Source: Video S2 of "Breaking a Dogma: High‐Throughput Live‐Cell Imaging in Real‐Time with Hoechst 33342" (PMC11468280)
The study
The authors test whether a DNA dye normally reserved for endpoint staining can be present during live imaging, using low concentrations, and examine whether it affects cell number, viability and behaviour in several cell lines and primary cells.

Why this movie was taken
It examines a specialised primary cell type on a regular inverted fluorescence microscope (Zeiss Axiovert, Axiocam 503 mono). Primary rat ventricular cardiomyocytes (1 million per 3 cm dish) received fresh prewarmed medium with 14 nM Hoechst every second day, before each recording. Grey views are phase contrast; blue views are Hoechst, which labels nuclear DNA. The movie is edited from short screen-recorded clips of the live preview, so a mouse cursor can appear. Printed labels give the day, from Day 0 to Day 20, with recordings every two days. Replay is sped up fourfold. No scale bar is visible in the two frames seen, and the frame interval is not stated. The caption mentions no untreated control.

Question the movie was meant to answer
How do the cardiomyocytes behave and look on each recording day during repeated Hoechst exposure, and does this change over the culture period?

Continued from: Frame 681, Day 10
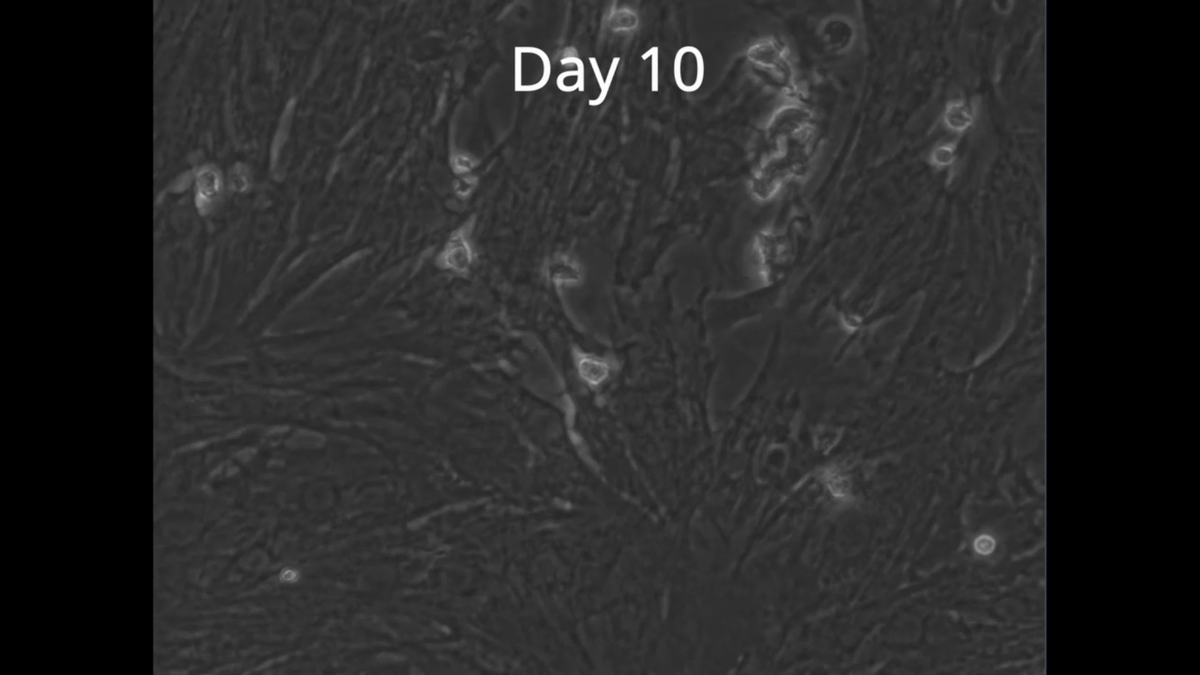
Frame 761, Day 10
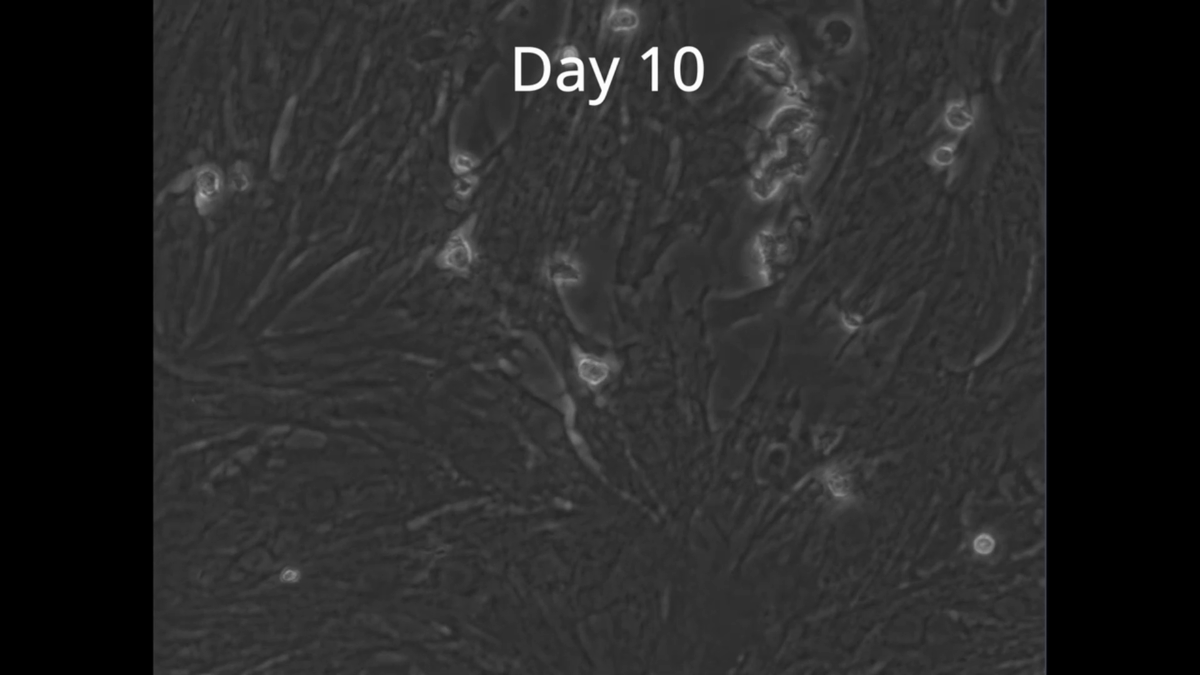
The Day 10 layer beats rhythmically. Bundles over much of the field shift along their axes and recoil together about every 11 to 12 frames, with seven beats in this clip, so excitation probably spreads between coupled myocytes. The movement is strongest in the bundles that fan from a shared area between the smooth patches and in a second aligned region beyond them. Directions differ from place to place, as local pulling gives and stage drift does not.

A phase-bright cell near the fan rocks with each beat by several per cent of a nuclear width, so it is tethered to contracting cells. The large phase-bright column does not move, as expected of debris or dead cells resting on a quiet area. Neither blebs nor breaks up.

The smooth patches neither widen nor close between beats, so if the layer retracted there, that happened earlier or is too slow to see here. The fan could reflect cells aligning along lines of pull, and contraction along it supports that, though crowding can also produce such a pattern. Areas that hold still may be rich in non-myocytes.

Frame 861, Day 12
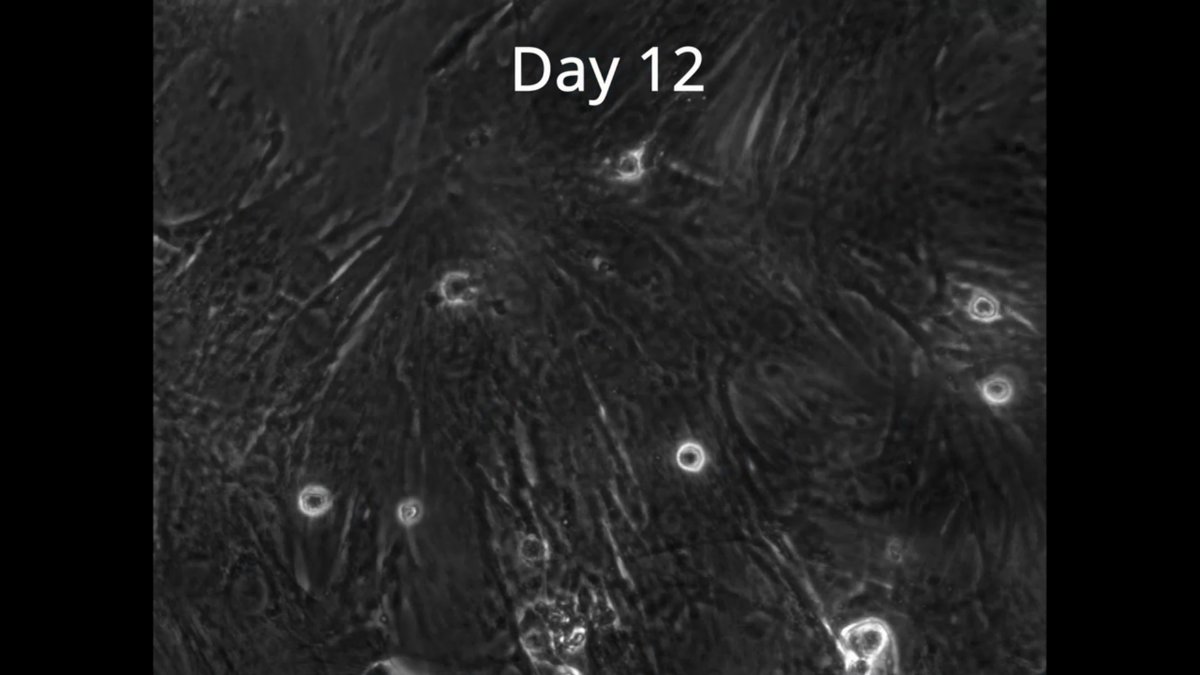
The Day 10 layer remains largely viable at the nuclear level and keeps its rhythm. Hoechst shows mostly smooth, oval nuclei that shift and recoil together about every 12 frames, the same interval as in the phase view. Contraction and nuclear integrity are therefore seen in the same dye-loaded field.

The ring-shaped body near the fan coincides with intense, lobed DNA, so it is probably a dying cell rather than empty debris, although overlapping nuclei remain possible. An isolated round cell also matches small, broken DNA, whereas the phase-bright column lacks matching condensed nuclei and is probably mostly debris. Faint nuclei at or within the smooth area beside that column support flat cells there rather than bare dish.

By Day 12, in what is probably another field, attached cells still form a continuous layer, with ridged bundles fanning from a common area. This fits cytoskeletal tension organised around a focus, perhaps including contractile myocytes. A vesicle-rich clump and a large, rounded body at the end of a taut strand may be degenerating cells; their DNA is not yet shown. The crisper ridges could reflect imaging contrast, so they do not establish myofibril maturation.

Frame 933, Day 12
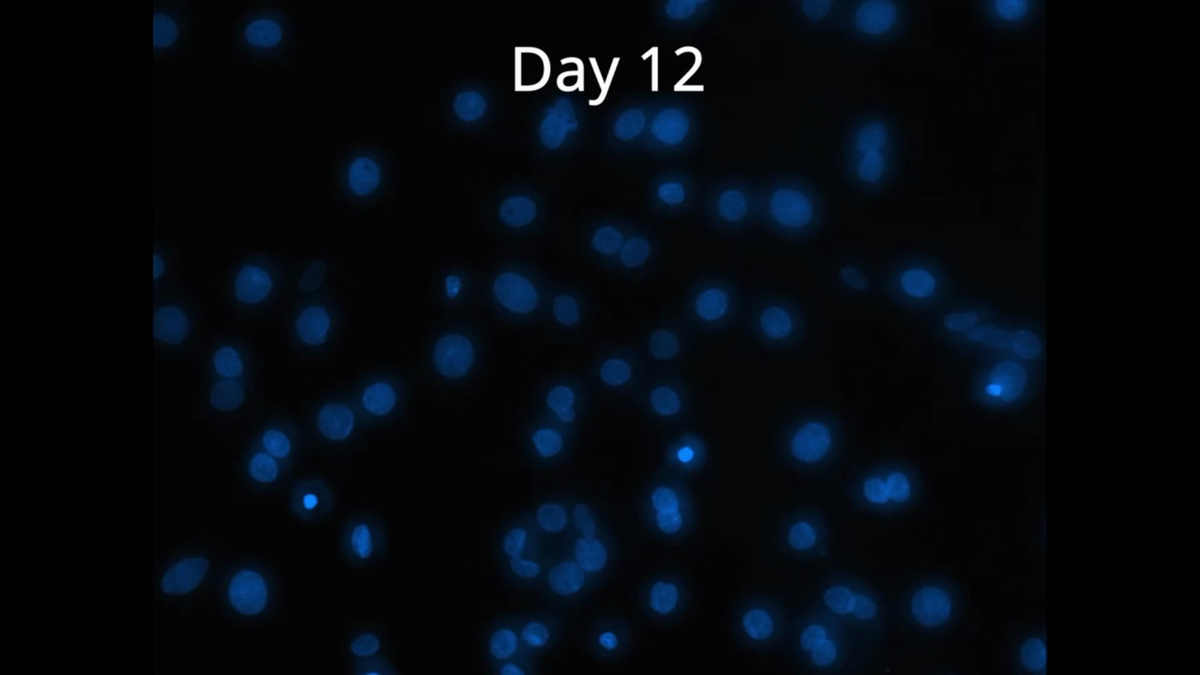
The Day 12 layer beats with two rhythms. In the phase view, one group that includes bundles and rounded cells near the middle shifts and recoils about every 14 frames, while cells to either side move about every 7. Adjacent groups at about half the rate could be separate pacemakers, or a region that answers only every second impulse. In other rat ventricular monolayers, non-conducting cells can slow or block the spreading wave [PMC6438583], so non-myocytes could divide the layer in this way.

Hoechst then finds mostly smooth, oval nuclei. Three round cells contain a small, intense DNA body and another holds fragmented DNA, consistent with death by chromatin condensation and breakup. Another small round cell has no matching nucleus and is probably a remnant.

The large body at the end of the taut strand also lacks condensed DNA, so it may be a bleb, vacuole or remnant. Several intact nuclei form a ring beside and partly over the vesicle-rich clump, perhaps in one multinucleate cell or in neighbours, possibly phagocytes, gathered around debris; without membrane borders these cannot be separated. No dense group of nuclei marks the point where the bundles converge, which favours cytoskeletal alignment over simple crowding. Close nuclear pairs remain common, compatible with binucleate myocytes.

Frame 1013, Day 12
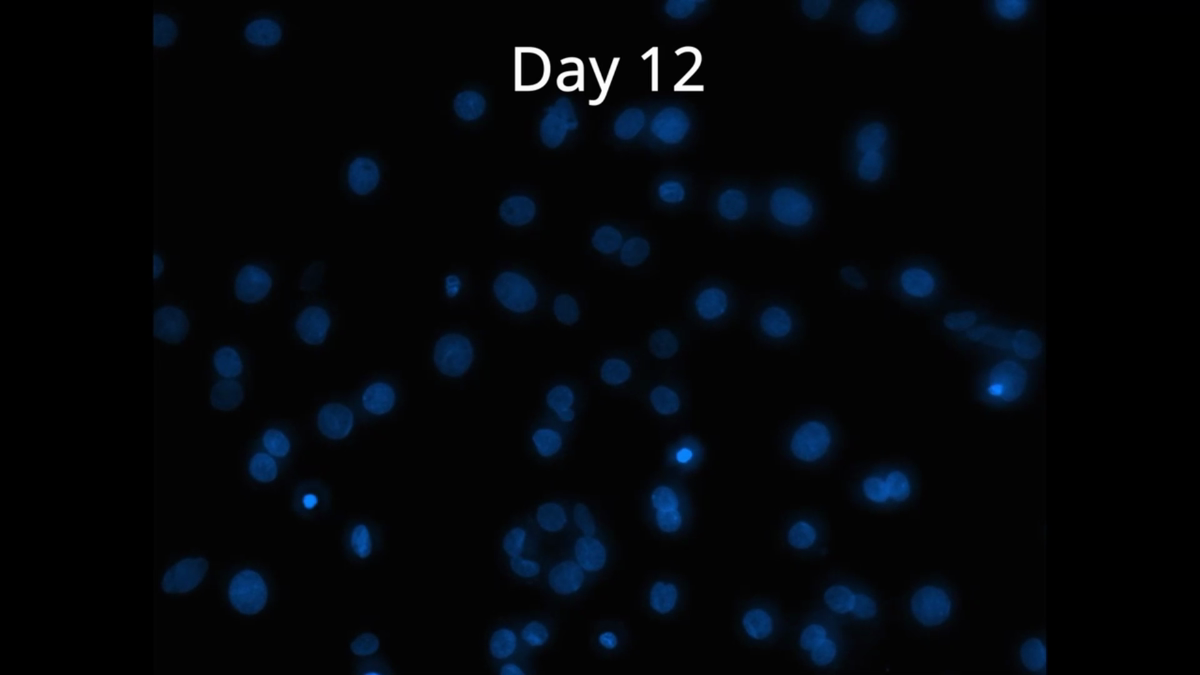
The Day 12 nuclei carry the same two rhythms. One group, including cells near the middle, is tugged about every 15 to 16 frames and the others about every 8, close to the intervals in the phase view. The near 2:1 ratio in both clips strengthens the idea of a region that follows every second impulse, although two independent pacemakers remain possible. The intact nuclei keep smooth, oval outlines and none divides. The ring of nuclei by the vesicle-rich clump keeps its arrangement, as expected of nuclei anchored by cytoskeleton in one cell or in firmly attached neighbours.

The compact DNA of the dead, rounded cells rides passively on the living ones. The body near the middle swings with the slower rhythm, as its whole round cell did in phase, and another follows the faster one, while one at the side hardly moves. Beating of the cells beneath explains this better than thermal motion of loosened chromatin, which would not keep time.

No intact nucleus begins to condense, and the general dimming, by nearly a fifth, is probably bleaching, so this short exposure causes no visible acute nuclear damage.

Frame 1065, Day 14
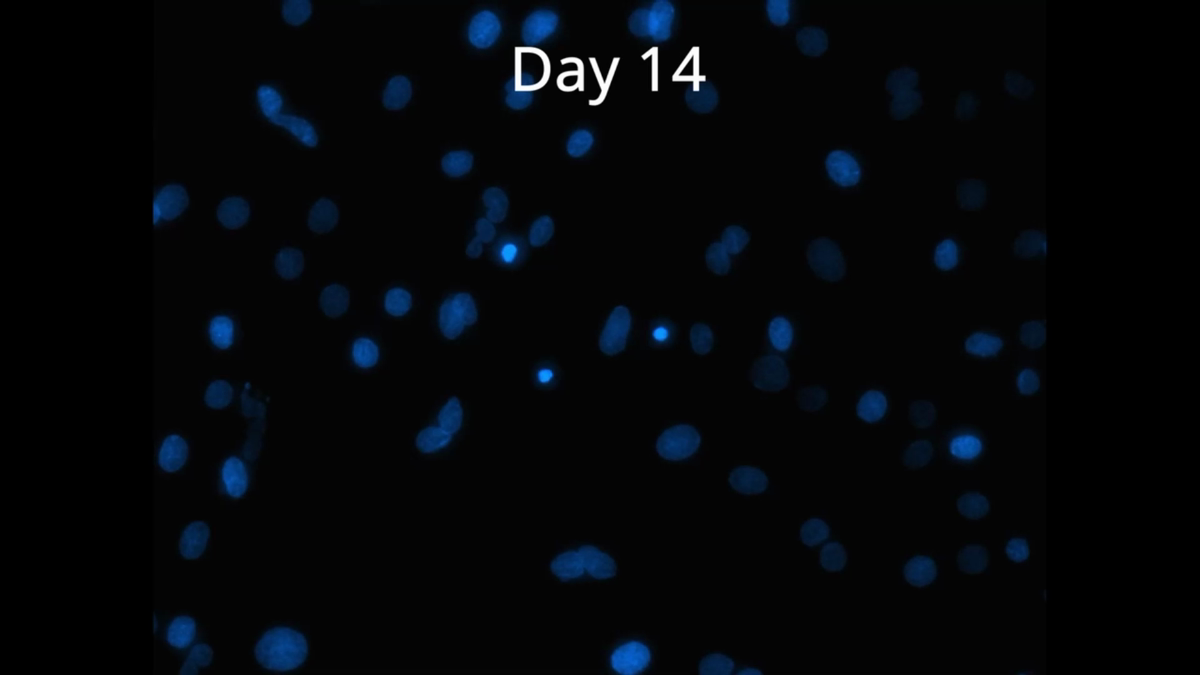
By Day 14 the culture, probably in another field, remains a living, beating sheet with a few cells dying on top. Bundles beside a smooth, triangular area make one large shared pull lasting several frames, then smaller ones. A second group beyond the triangle also moves, partly at about 7-frame intervals, so rhythm and strength vary across the sheet. The triangle itself stays nearly still. An intact, elongated nucleus lies within it, so it is probably covered by a flat, non-contracting cell rather than bare dish.

Three round cells resting on or beside this area each coincide exactly with a single small, intense Hoechst body. DNA packed far smaller than neighbouring nuclei fits pyknosis, probably late apoptosis, better than mitotic rounding. The one on the beating bundles rocks with them, while the one on the triangle moves far less, as expected of dead cells carried by what lies beneath. An angular phase-bright body nearby and the larger clumps lack matching condensed DNA, so they may be remnants or degenerating cells. A faint, speckled streak could be dispersed DNA or dye-retaining debris.

Most other nuclei remain smooth and oval, many in close pairs. Some are dim, perhaps from depth or focus.

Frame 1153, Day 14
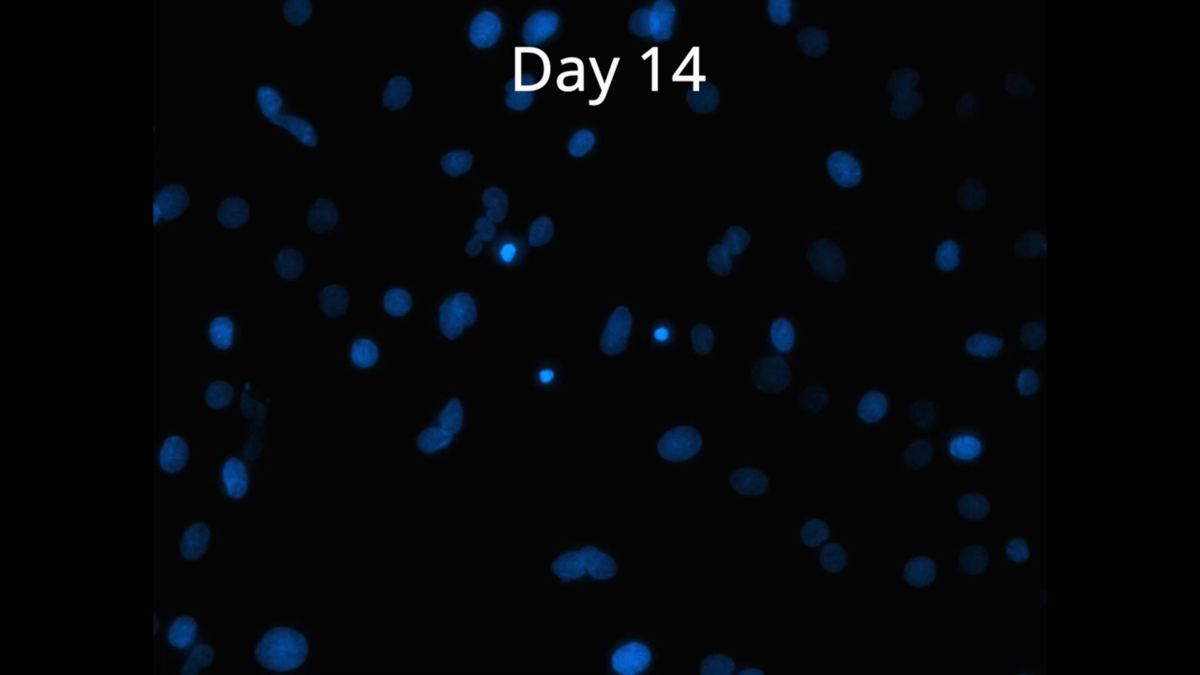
The Day 14 nuclei keep beating time, with no division or new death in this clip. Most intact nuclei in the contracting areas shift and recoil together about every 7 to 8 frames, by up to several per cent of their width. Some gaps last about twice as long, as if a beat were skipped. Such irregularity could come from an unsteady pacemaker or from impulses that fail to spread through the layer.

The three pyknotic nuclei stay single and compact, consistent with a finished collapse rather than DNA still breaking up. The one on the beating bundles swings with each beat, the one on the smooth triangle moves much less, and the third is almost still, so the dead cells report which living cells beneath them contract. The faint speckled streak dims most noticeably, probably because bleaching shows first in sparse, weakly bound dye.

Beside one pyknotic nucleus, a chain of small lobes stays smooth and dim. This DNA is not packed like the dead cell's, so it fits a lobed nucleus, micronuclei from an earlier faulty division, or overlapping nuclei better than apoptotic fragments. Hoechst could contribute to such errors, but one example without a control cannot show it.

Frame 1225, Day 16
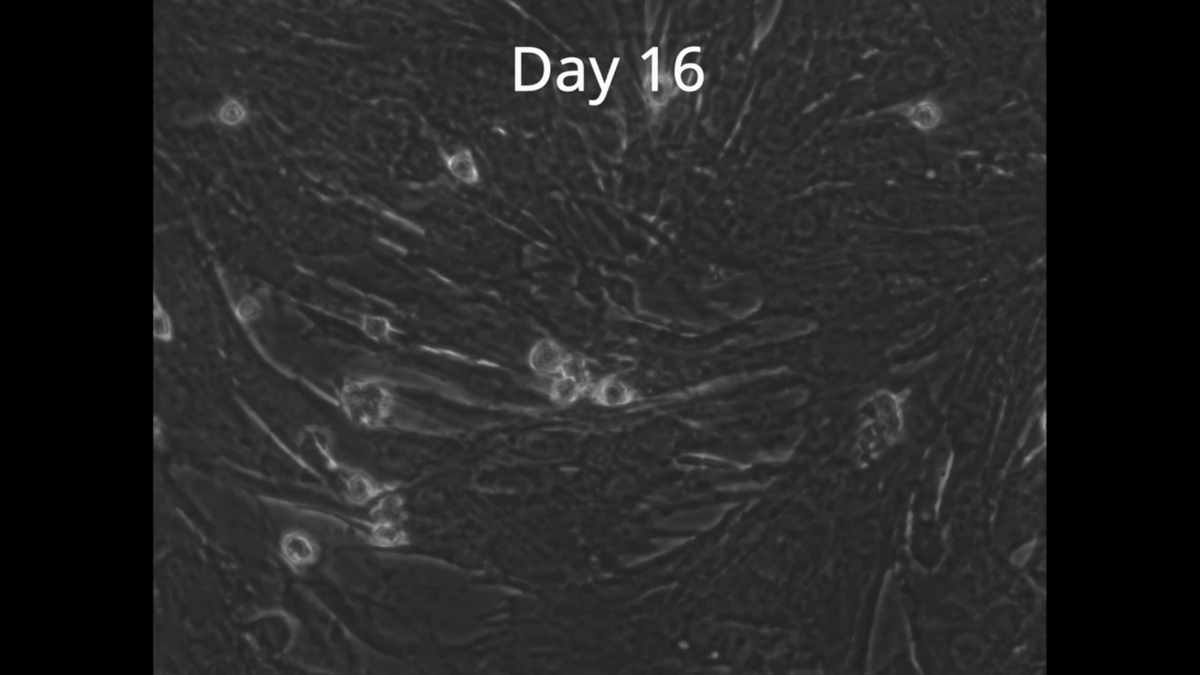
By Day 16 the culture, probably in another field, still beats as a continuous attached sheet. Spindle-shaped cells fanning from a focus and the curved bundles beside them shift and recoil together about every 10 frames, six times in this clip, so much of the sheet is probably coupled. The fan pattern recurs from Day 10 onward, so the cells probably keep organising along shared lines of adhesion and tension despite repeated dosing, and the myocytes among them still shorten along those lines. Faint oval outlines within the sheet look like intact nuclei, though Hoechst must confirm this.

Rounded, phase-bright cells sit singly and in clumps, several along strands or the margins of smooth, flat cells. Two larger bodies are packed with vesicles, one at the end of a long, smooth cell. They could be vacuolated, degenerating cells or phagocytes filled with debris; phase contrast cannot decide. The one on the long cell rocks slightly in time with the sheet, so it is attached to cells that beat or are pulled by beating neighbours.

Other areas hold nearly still, which may mark non-myocytes.

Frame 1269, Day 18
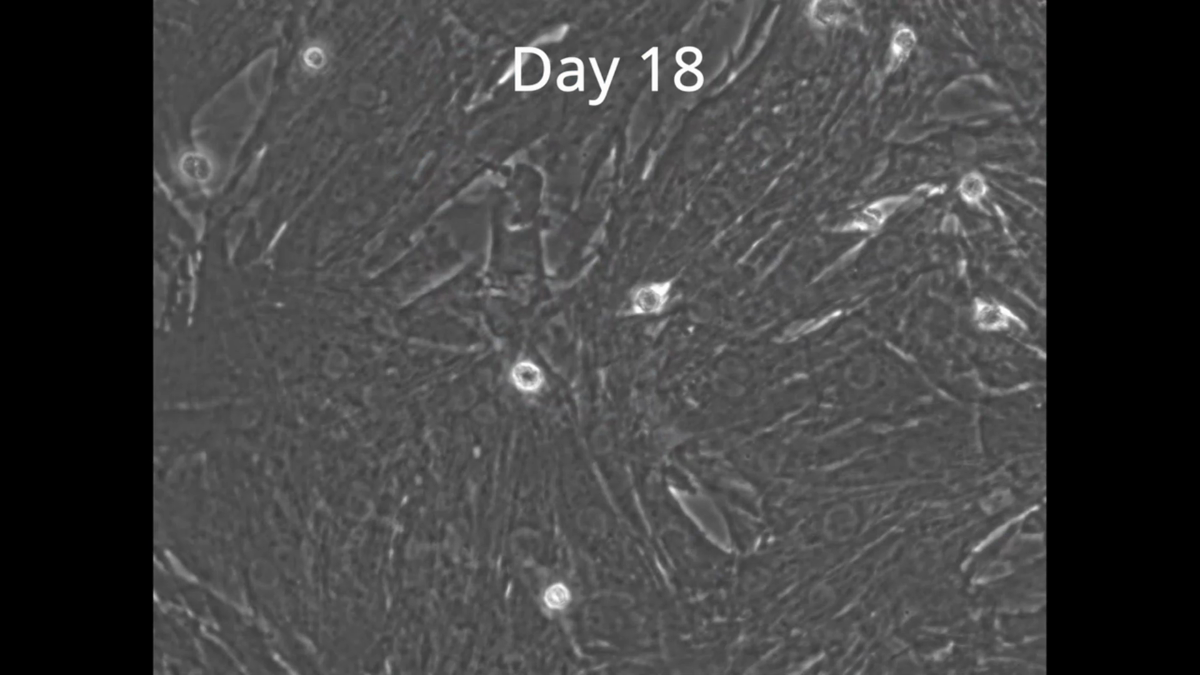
The Day 16 layer stays mostly living and beats at the nuclear level. Hoechst shows smooth, oval nuclei throughout, supporting the earlier faint outlines. Many shift and recoil together three times, about 9 frames apart, close to the interval in the phase view; none condenses or divides. A few small, intense DNA bodies, one bilobed and lying against a dim oval nucleus, fit pyknotic cells resting on living ones or engulfed by them. One round cell and two ring- or oval-shaped bodies in phase line up with compact DNA, so these are probably dead cells. Most other rounded cells and clumps do not, so many of those are probably remnants. A few nuclei are clearly larger and give more signal; they may be polyploid, as is common in cardiac cells, or overlapping.

By Day 18, in what is probably another field, elongated cells still form a continuous sheet fanning from a focus. Only scattered rounded cells remain here, some with pointed processes that suggest partly retracted, still tethered cells. Structural survival thus continues, without proving that death has slowed.

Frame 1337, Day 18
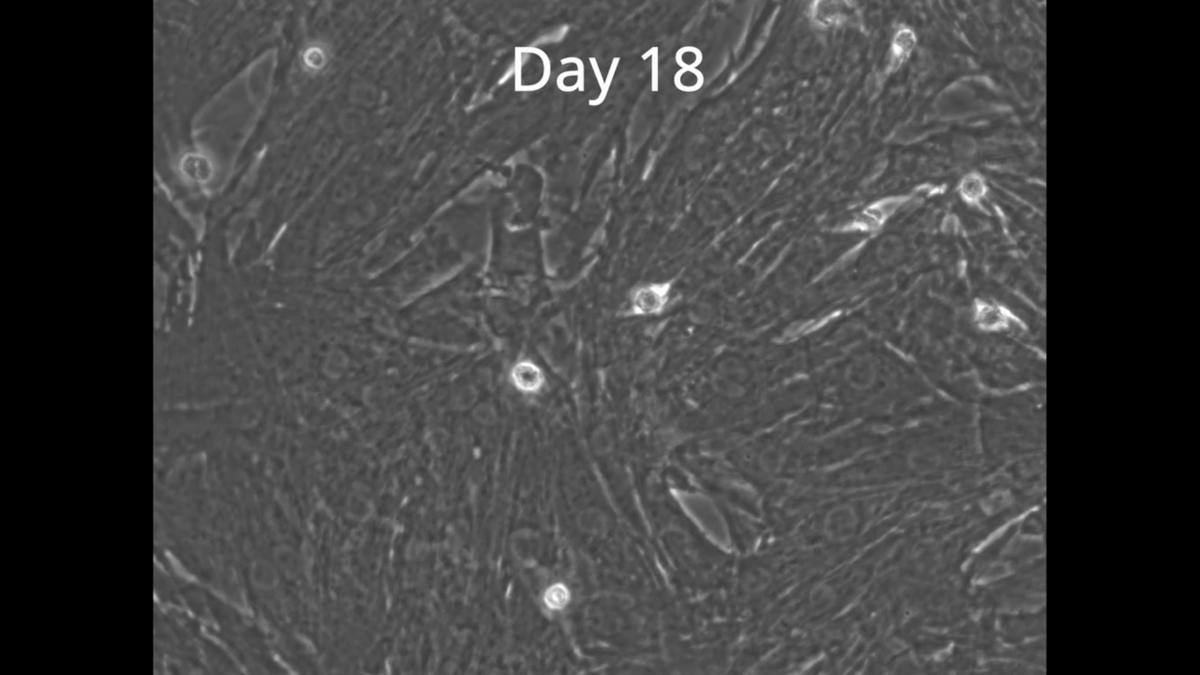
The Day 18 layer beats regularly and widely. Over much of the sheet, ridged bundles shift and recoil together about every 7 to 8 frames, with about nine beats in this clip. The movement covers more of this field than of any earlier one except perhaps Day 14, so many contractile cells are probably well coupled here after eighteen days of repeated dosing. The small changes of texture among the granules and ridges are therefore mostly this shared displacement, not flicker.

Round and pointed cells tethered to the sheet rock slightly at the same rhythm, as passive loads on contracting cells should. The pointed cells neither retract further nor respread between beats, so any rounding is slower than this clip.

Faint round outlines within the sheet, some with darker or denser spots, resemble intact nuclei with nucleoli. That would fit living, attached cells, though Hoechst has yet to confirm it in this field. Contraction makes myocytes certain in this layer, but passive pulling of neighbours means that not every moving cell need be one.

